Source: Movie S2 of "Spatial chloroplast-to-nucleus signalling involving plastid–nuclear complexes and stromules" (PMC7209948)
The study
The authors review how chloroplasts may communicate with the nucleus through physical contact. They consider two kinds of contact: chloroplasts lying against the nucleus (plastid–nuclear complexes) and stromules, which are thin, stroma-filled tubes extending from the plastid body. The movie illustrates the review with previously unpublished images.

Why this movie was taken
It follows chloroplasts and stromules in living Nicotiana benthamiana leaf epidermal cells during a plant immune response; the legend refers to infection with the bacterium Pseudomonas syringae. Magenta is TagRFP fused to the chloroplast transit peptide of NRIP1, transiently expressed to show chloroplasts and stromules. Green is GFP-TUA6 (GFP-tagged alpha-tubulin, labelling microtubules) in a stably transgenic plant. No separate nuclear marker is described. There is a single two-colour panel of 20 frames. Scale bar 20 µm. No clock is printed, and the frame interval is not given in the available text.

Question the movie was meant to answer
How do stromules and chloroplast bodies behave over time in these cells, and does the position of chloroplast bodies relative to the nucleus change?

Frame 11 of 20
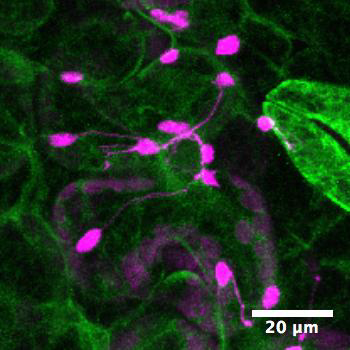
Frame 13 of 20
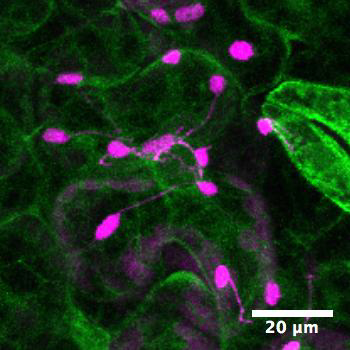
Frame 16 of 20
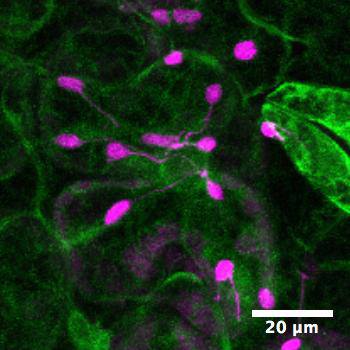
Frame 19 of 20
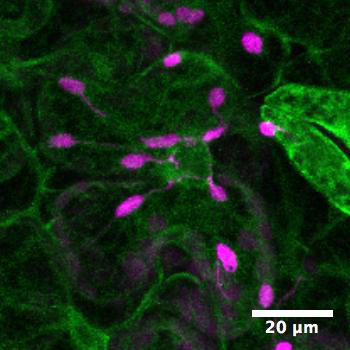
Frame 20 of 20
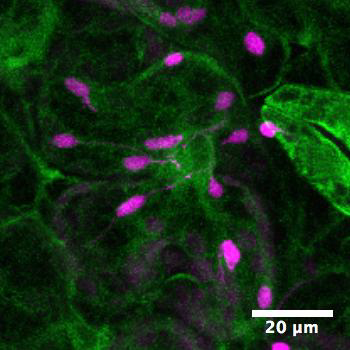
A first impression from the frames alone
Left chloroplast backs away until its rear stromule is used up, then returns toward the nucleus: a possible two-sided tether. Seen: the body backs away by roughly 10 µm between frames 9 and 13 while its rear stromule shortens and hooks and its front stromule lengthens but stays at the cluster. The rear tube is almost gone by about frames 14-15, the body pauses, and it then moves back in by several µm in frames 17-20 as the front tube shortens. Inference: body position may be set by competition between front and rear attachments, with inward movement resuming once the rear one is lost. The hooked rear tube in frames 12-13 looks slack, so at that time it was probably not pulling; actin-driven transport of the body, with both tubes following passively, remains possible.

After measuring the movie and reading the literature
Two-tailed chloroplast leaves nucleus, then returns partway
In one plant cell, a chloroplast with a thin tube at each end slid away from the nucleus until its outer tube was used up and later came a little way back, but it had also moved inward while that tube was present, so the tube did not lock it in place.

No tube was cut, actin and ER are unlabelled, and the sample is one withdrawing chloroplast in one cell, so this movie cannot show what moves the body.

The event itself is there. Between frames 9 and 13 the chloroplast left of the nucleus travels 14.2 µm outward while the tube on its far side shrinks from 16.5 to 4.6 µm, curls into a hook and is gone by frame 15. It rests, then shifts 4.9 µm inward over frames 17-20. Drift, bleaching and focus do not explain this.

The nucleus, seen only as a round gap in the tubulin signal, moves left until frame 12 and right afterwards. Relative to it the withdrawal stands at 9.1 µm for frames 9-13, but the return shrinks to 2.7 µm, nearly all between frames 17 and 18. The front tube does not shorten in that interval.

A rear tube did not lock a body in place. Both two-tailed chloroplasts, 2 of 2, moved nearer the nucleus with a rear tube present: the focal one in frames 3-5, when the tube was being drawn out, and again by 3.5 µm in frames 8-9; the lower-left one by 5.4 µm in frames 12-13, though its thread is faint then. After loss, only 1 of 5 intervals was clearly inward.

Some measurements favour a tether. With the rear tube present, outward steps outnumber inward 3 to 1. In frames 17-20 the lower-left body, its rear thread plain, fell 1.6 µm behind the moving nucleus while the focal one, now without a rear tube, drew closer. A weak restraint is therefore possible, at about 15%.

I favour stromule-directed movement in a cell with a moving nucleus. The outward path lies within 22 degrees of the rear tip in frames 9-12, in line with chloroplasts moving toward stromules in this plant, and moving nuclei are known to lengthen and shorten stromules in Arabidopsis. Whether the tube pulls, guides or follows is untested.

The source review marks this very chloroplast with white arrowheads in its Figure 2 and reports the withdrawal, crediting stromule extension; one panel shows the hook. Opposing pulls from two stromules were described in 2018. What remains is one detail in one chloroplast: the trailing tube is consumed as the body backs along it. Laser cutting with actin labelled, in many two-tailed chloroplasts, would test it.

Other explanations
A. Two-sided tether, return released by loss of the rear tube: ~15%. For: tube gone by f15 and return at f17-18; outward moves outnumber inward 3 to 1 with the tube present; lower-left body with a rear thread lags behind the nucleus in f17-20 while the focal one follows. Against: inward moves with a rear tube in 2 of 2 bodies; no inward move for f15-17; slack hook f12-14. A weak restraint that can be overpowered is not excluded.
B. Rear stromule reels the body outward: ~20%. For: alignment in f9-12 and shortening. Against: hook at f12-13 while the body moves 2 µm at 47 degrees to the tip; the tip itself moves 3.2 µm inward at f10-11.
C. Streaming or actin carriage with passive tubes: a form of the best explanation; untested, no actin marker.
D. Nuclear motion alone: does not explain the outward leg (+9.1 µm in the nuclear frame); it accounts for roughly half of the lab-frame return.
E. Focus, bleaching, drift or misidentified body: ~5%.

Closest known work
PMC7209948 (source, opened): same chloroplast and withdrawal; credits stromule extension. PMC5815851, Kumar et al. 2018 (opened), nearest independent paper: chloroplasts move in the direction of stromules or toward kinks; stromules retract to actin anchor points; Fig 8 supplement 2 describes a chloroplast with two stromules 'resulting in opposing forces and minimal movement' and a one-stromule chloroplast pulled rapidly, under partial actin disruption. So the two-sided-pull idea is in print; it leaves open drive versus guidance. PMC5498514, Erickson et al. 2017 (opened): in Arabidopsis, moving nuclei pull out stromules, which shorten when the nucleus reverses, and plastids follow; mentions Gunning 2005 'remnant loops' (Gunning not opened). PMC10726010 (opened): ER contact pulls stromules, they retract on release, hooked forms. PMC12481158 (opened): tethering at the pathogen interface, distant. Left as new: only that, in 1 chloroplast, the trailing tube was consumed as the body backed along it.

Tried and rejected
Drift as cause. Mesophyll patch for drift: correlation jumps after f12. Template matching of the nucleus: unstable, replaced by circle fits and a bootstrap. Bleaching or focus loss of the rear tube. First drift script failed. Lower-left thread: radial peak test weak in f9-16; ridge test against random spots inconclusive because control spots include other structures. My earlier wording that the tubes 'do not predict' direction, and that the f8-9 move exceeds the return, was too strong and is withdrawn. Frame interval not used because figure clock and frames disagree.

